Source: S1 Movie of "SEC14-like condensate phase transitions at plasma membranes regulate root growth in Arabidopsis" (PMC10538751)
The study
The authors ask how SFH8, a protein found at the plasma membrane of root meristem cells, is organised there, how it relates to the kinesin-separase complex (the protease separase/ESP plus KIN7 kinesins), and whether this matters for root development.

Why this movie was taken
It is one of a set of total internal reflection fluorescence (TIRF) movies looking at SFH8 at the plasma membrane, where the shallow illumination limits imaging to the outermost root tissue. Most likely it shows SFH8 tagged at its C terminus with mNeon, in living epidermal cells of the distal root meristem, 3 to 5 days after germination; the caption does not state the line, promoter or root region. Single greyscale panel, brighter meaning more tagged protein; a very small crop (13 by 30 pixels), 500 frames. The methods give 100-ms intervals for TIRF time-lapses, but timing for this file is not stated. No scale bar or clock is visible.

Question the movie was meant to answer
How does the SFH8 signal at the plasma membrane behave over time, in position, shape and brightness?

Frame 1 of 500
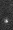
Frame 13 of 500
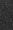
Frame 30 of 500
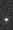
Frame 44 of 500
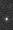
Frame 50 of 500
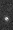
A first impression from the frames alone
SFH8 patch translates one way at near-constant pace for over 40 s, at a speed that could be either transport or root growth. In the frames, the patch advances about 20 original pixels along an almost straight line. The pace is nearly the same before and after the dark spell, during the dimming and through the blur. Free or confined diffusion does not produce this, and a membrane-bound lipid-transfer protein is not expected to travel this way. The notes favour slow transport. One alternative deserves more weight: at an assumed pixel of about a tenth of a micrometre and 100 ms per frame, the pace is a few micrometres per minute. That is the order of whole-root advance known for Arabidopsis seedlings, whose distal meristem is pushed forward by elongation behind it. Indifference to every brightness change is also what bulk movement would give. The evidence against drift rests on only two faint recurring sources. If it holds, SFH8 assemblies are moved relative to the membrane, which would matter for the KIN7 link.

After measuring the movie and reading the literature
Membrane protein spot glides straight; cause unresolved
In one movie, one glowing spot of the root protein SFH8 slides in a nearly straight line at almost constant speed for over 400 frames, which the authors already call a directional track, but this tiny crop cannot show whether the cell moves the spot or the whole root slides past the camera.

The tests that would name the cause cannot be run on this file: other spots in the uncropped field, a wall or microtubule marker, fixed roots, and drug or kin7 controls. What follows is one spot in one movie.

SFH8 is a lipid-transfer protein at the root plasma membrane. Here one spot glides from the middle of a tiny crop out through its top. It was fitted in 393 of 410 frames, moving 0.0458 px per frame, 6 degrees off vertical, with residuals of 0.16-0.22 px and an MSD exponent of 1.96. None of 20,000 simulated random walks was as straight. It vanishes for frames 13-29 and returns within one frame at full brightness, on the extrapolated line, while the background hardly changes. Pace in five periods is 0.043-0.050, with a slow window around the blur, so 'near-constant' is fair and 'constant' is not.

Is this unusual for SFH8? Only over long stretches. At 150 frames 0 of 30 S2 tracks and 0 of 11 S3 tracks match it, but at 30 frames 37 of 45 S2 tracks do, and at 100 frames 3 of 34.

What carries it is unresolved. With assumed 65-160 nm pixels and 100-ms frames the pace is 1.8-4.4 um/min; root tips advance 0.8-5 um/min, so a sliding root is possible. Against sliding, 8 of 8 flicker events at the left edge stay in rows 5-7, with no row trend, S3 hardly drifts and S2 spots share no velocity. For sliding, those eight events may be only two bouts, with a chance of up to 0.25, and the last five lean weakly in the patch's direction. Light fixed to the glass would behave the same. I put carriage by the cell at about 45%, root or stage motion at 38%, and an object outside the membrane at 13%.

Ordinary diffusion is effectively excluded for this spot. The blur, in which light is first spread and then partly lost, leaves even the membrane location inferred.

The paper captions this movie 'a diffusive cluster following a directional track'. Its peer-review file describes directional SFH8 movement along microtubules. Fig 4 and S4, S7 and S9 Figs do not plot this track, and the Methods assume Brownian motion without mentioning drift correction. The nearest opened paper is thus the source itself. What remains is a measurement: 'diffusive' is the wrong word for this spot, and drift has not been excluded.

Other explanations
(1) Whole-root sliding or growth, or stage drift, about 38%. FOR: the pace of 1.8-4.4 um/min is within 50-300 um/h (0.8-5 um/min) for 4-5-day-old root tips (PMC5498147); no diffusion about the line; pace is largely indifferent to brightness; the last five edge events lean weakly the same way. AGAINST: 8 of 8 edge events in rows 5-7, drift-free S3, no common velocity in S2. S2 and S3 are other recordings and cannot exclude drift in S1. (2) A particle outside the membrane (debris, vesicle, streaming or medium), about 13%. FOR: abrupt dark spell and return, blur, shared drift of puncta in S5. AGAINST: slow steady pace; S5 puncta move several times faster per frame, at unknown relative timing. (3) Free or confined membrane diffusion, under 2%: MSD exponent 1.96 and R2 0.998. (4) Pushing by cellulose synthesis, about 2%: 0.35-0.43 um/min (PMC6161165) is about 4-12 times slower if frames are 100 ms, but pixel size and timing are assumed.

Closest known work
Nearest: PMC10538751 (source, opened). Same movie, captioned directional, with directional movement along microtubules in its peer-review file. What is left as new is only the measurement (near-constant pace, exponent 1.96, inconclusive drift test). PMC5498147 (opened in passages): root tips move 50-300 um/h, matching this pace range; no membrane clusters. PMC6161165 (opened in passages): cellulose synthase complexes at 346-430 nm/min, stacks drift-corrected; directed membrane particles, but slower and another protein. PMC6601011 (opened in passages): nanodomain proteins fitted with constrained diffusion, D 0.005-0.063 um2/s; unlike this track. PMC10656550 (opened in passages): microtubule-associated cellulose synthase compartments; another cargo. PMC8750215 (not opened; abstract): myosin VIII tail stable in the membrane.

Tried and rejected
My first comparison with S2 and S3 (68 versus 15 and 5) was unfair, because span/residual grows with track length; matched windows show S2 is as straight below about 100 frames. Shutter or dropped frames for the dark spell: rejected, since background persists. Duplicates: none; position is continuous over the gap. Random-walk chance: rejected. Shift-and-stack search for faint co-moving companions: nothing stood out, but with no positive control and a 13 x 30 crop it does not count. First event catalogue had a broken threshold and was replaced. Matching Image 5 to S1: not shown. A microtubule growth speed was sought and not found in the opened passages.

